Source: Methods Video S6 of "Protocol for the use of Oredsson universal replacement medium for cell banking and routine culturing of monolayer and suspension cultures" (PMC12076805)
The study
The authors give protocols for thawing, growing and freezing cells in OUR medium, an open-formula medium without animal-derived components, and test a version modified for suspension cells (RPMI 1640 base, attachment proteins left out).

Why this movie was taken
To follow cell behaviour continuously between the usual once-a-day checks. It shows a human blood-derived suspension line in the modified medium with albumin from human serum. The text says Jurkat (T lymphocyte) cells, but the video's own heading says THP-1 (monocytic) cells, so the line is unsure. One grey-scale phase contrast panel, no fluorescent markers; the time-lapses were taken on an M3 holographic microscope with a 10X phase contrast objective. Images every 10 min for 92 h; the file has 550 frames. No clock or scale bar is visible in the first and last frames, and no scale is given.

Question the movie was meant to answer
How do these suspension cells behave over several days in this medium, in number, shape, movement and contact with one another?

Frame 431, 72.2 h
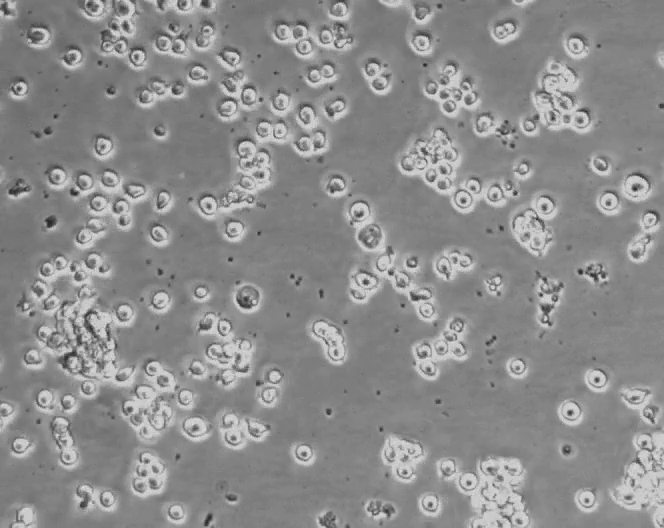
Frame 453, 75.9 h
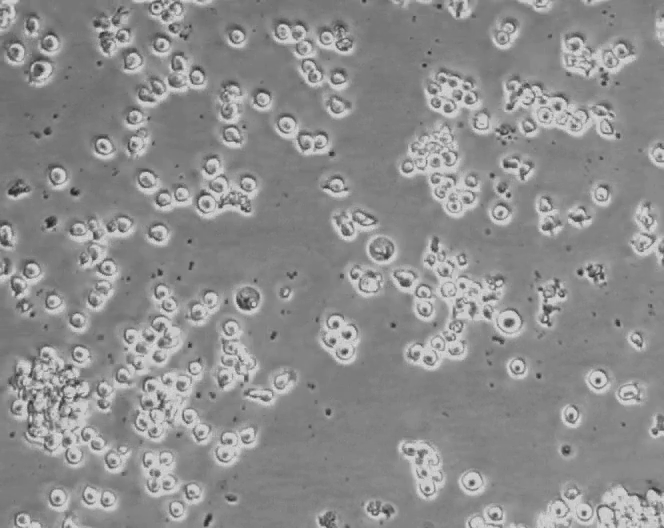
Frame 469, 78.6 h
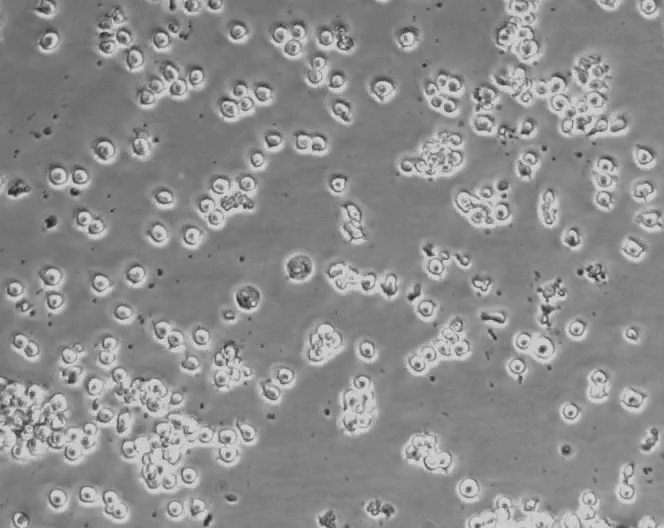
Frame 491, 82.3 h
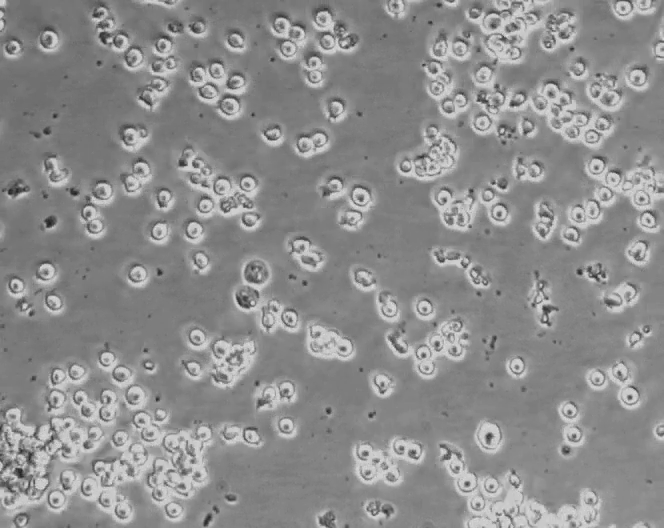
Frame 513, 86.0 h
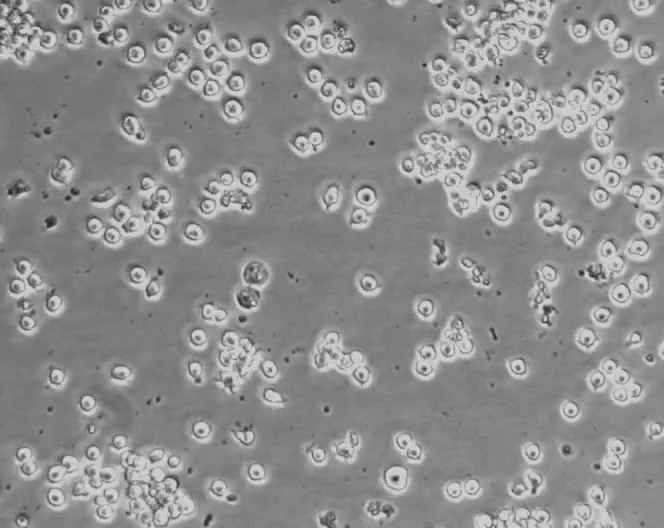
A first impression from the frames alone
Three-way division that apparently reverses completely, leaving one motile giant cell. Seen: the giant cell shows three dark centres at about 77.6 h and three separate-looking bodies at 77.7 h. Two of these rejoin by 78.4 h, and the last small one disappears into the larger by about 78.9 h. The restored cell then travels several diameters, stays bright and does not divide again for about 9 h. Known: polyploid cancer cells often divide with multipolar spindles and incomplete cytokinesis. Inference: all three furrows regressed, or persistent bridges pulled the daughters back together, giving a viable multinucleate cell. Survival and motility after re-fusion are the unusual part, since the outcome of such a division is rarely followed continuously in a suspension line.

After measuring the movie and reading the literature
Giant cell splits three ways, then rejoins
One very large leukaemia-type cell split into three rounded bodies that came back together within about 80 minutes into a single cell of about the original size, probably because the division was never finished, although bridges and nuclei could not be seen.

What cannot be tested comes first: the movie shows no membrane, chromatin or bridge, so how the cell came back together is inference. What is seen is one event, in one cell.

A cell about 1.6 times the diameter of its neighbours enters from the right edge already giant at 71 h. At 77.6 h its dark centre is replaced by three, and soon three round, outlined bodies sit beside a small bystander. Two become one by 78.4 h; the third, still touching the larger, is gone by 78.9 h. One large cell remains. It is followed for another 9.4 h, during which no division was seen, though another large cell lies against it after 5 h and its identity from there rests on size.

The first reader was right about this sequence. Neighbouring frames differ, and the number of nearby objects falls by one at each rejoining. Diameter is 23.5 px before and 23.4 px after, and hand-read sizes of the three bodies add up to about the mother's volume. Against this, automatic fits of the touching daughters gave about half that volume; I take those as fit failures, but the hand readings carry about 20% error. A lost daughter would have shown; a small fragment would not.

In the THP-1 movie, one of three large-cell divisions viewed looks like a two-way reversal (frames 298-306). It is a weaker case: that giant was ragged before splitting and briefly two-lobed again at 338. The one three-way division there did not rejoin in the frames viewed, to 279. So three-way divisions rejoined in 1 of 2 seen, with no census behind the number. A large cell in the main movie divided in two at 177-181, but was viewed only to 185, too briefly to serve as a full control.

The simplest reading is unfinished division: deep furrows, no final cut, then relaxation in turn. Fusion of separated sisters and deep lobing of an undivided cell remain possible. A multinucleate product and active crawling are untested.

The source paper does not mention the event. The kind is known: confined HeLa cells divide into three to five and sometimes rejoin, and Hodgkin cells regress a furrow with the bridge intact, though a few there only appeared to fuse. What is left is one stepwise record in an untreated suspension culture: a further case, not a new phenomenon.

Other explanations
1. Fusion of fully separated sisters (about 10%): same pixels; needs a midbody or membrane marker.

2. Deep lobing of one never-divided cell (about 10%): supported by the shape-changing S5 giant (338). Against: three outlines each with its own focus, summing by hand to about the mother's volume at 466, after the single centre broke up at 460-462. Needs a chromatin marker.

3. One body engulfing others (about 3%): no inner outline seen after 471.

4. Overlap in depth or an escaped daughter (about 2%): against, the census and conserved size. Control: a small doublet near (410,450) looks merged at 505, 525 and 535 and reopens within a few frames, so overlap does mimic fusion briefly; the giant did not reopen in any frame viewed. Loss of a fragment below about 15-20% of volume is not excluded.

5. Duplicated or spliced frames (<1%): checks.

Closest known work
Nearest opened: PMC3382600 (in part): HeLa under confinement; three- to five-daughter divisions, daughters sometimes 're-fuse', with cell fusion at 60 min in a tetra-daughter division. Same: multi-daughter division with rejoining on about this time scale. Differs: adherent line, imposed confinement; passages read do not say whether all daughters became one cell.

PMC4416800 (in part): Hodgkin lines; 3.2% of 250 KMH2 divisions fully furrowed, stayed joined by a thin bridge, then regressed to a binucleate cell; 0.8% only appeared to fuse and later rounded up as two. Same: blood-cancer suspension lines. Differs: two-way, small mothers. The 0.8% is a warning for our case.

PMC5432067 (in part): summarises re-fusion of tethered sisters in Hodgkin lines. PMC3870723 (Rengstl 2013): not available. PMC6721694 (in part): heat stress, adherent lines; cytokinesis failure and fusion followed by multipolar division. PMC4891019, PMC9957731: abstracts only.

Left as new: one three-way division undone stepwise in an untreated suspension leukaemia culture, with size compared before, during and after.

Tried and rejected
- Ray fit and wide ring fit locked onto inner shading in many frames, for example 16 px for the rejoined giant; replaced by a bounded fit, itself wrong on touching daughters.
- Low daughter sizes first suggested hidden material; the pixel grid read by eye did not support that.
- Template search for giants: 23 hits in the main movie, none at the same threshold in S5 and unreliable ones lower; no frequencies obtained.
- Escaped daughter at 468: rejected by census.
- Control division at 177-181 in the main movie: viewed only to 185, shorter than the 80 min the reversal took, so it does not show lasting separation.
- Not run, no calls left: a full census of large-cell divisions, frame-by-frame tracking of the rejoined cell, adherent movies. Not possible: dry mass, chromatin, bridges.

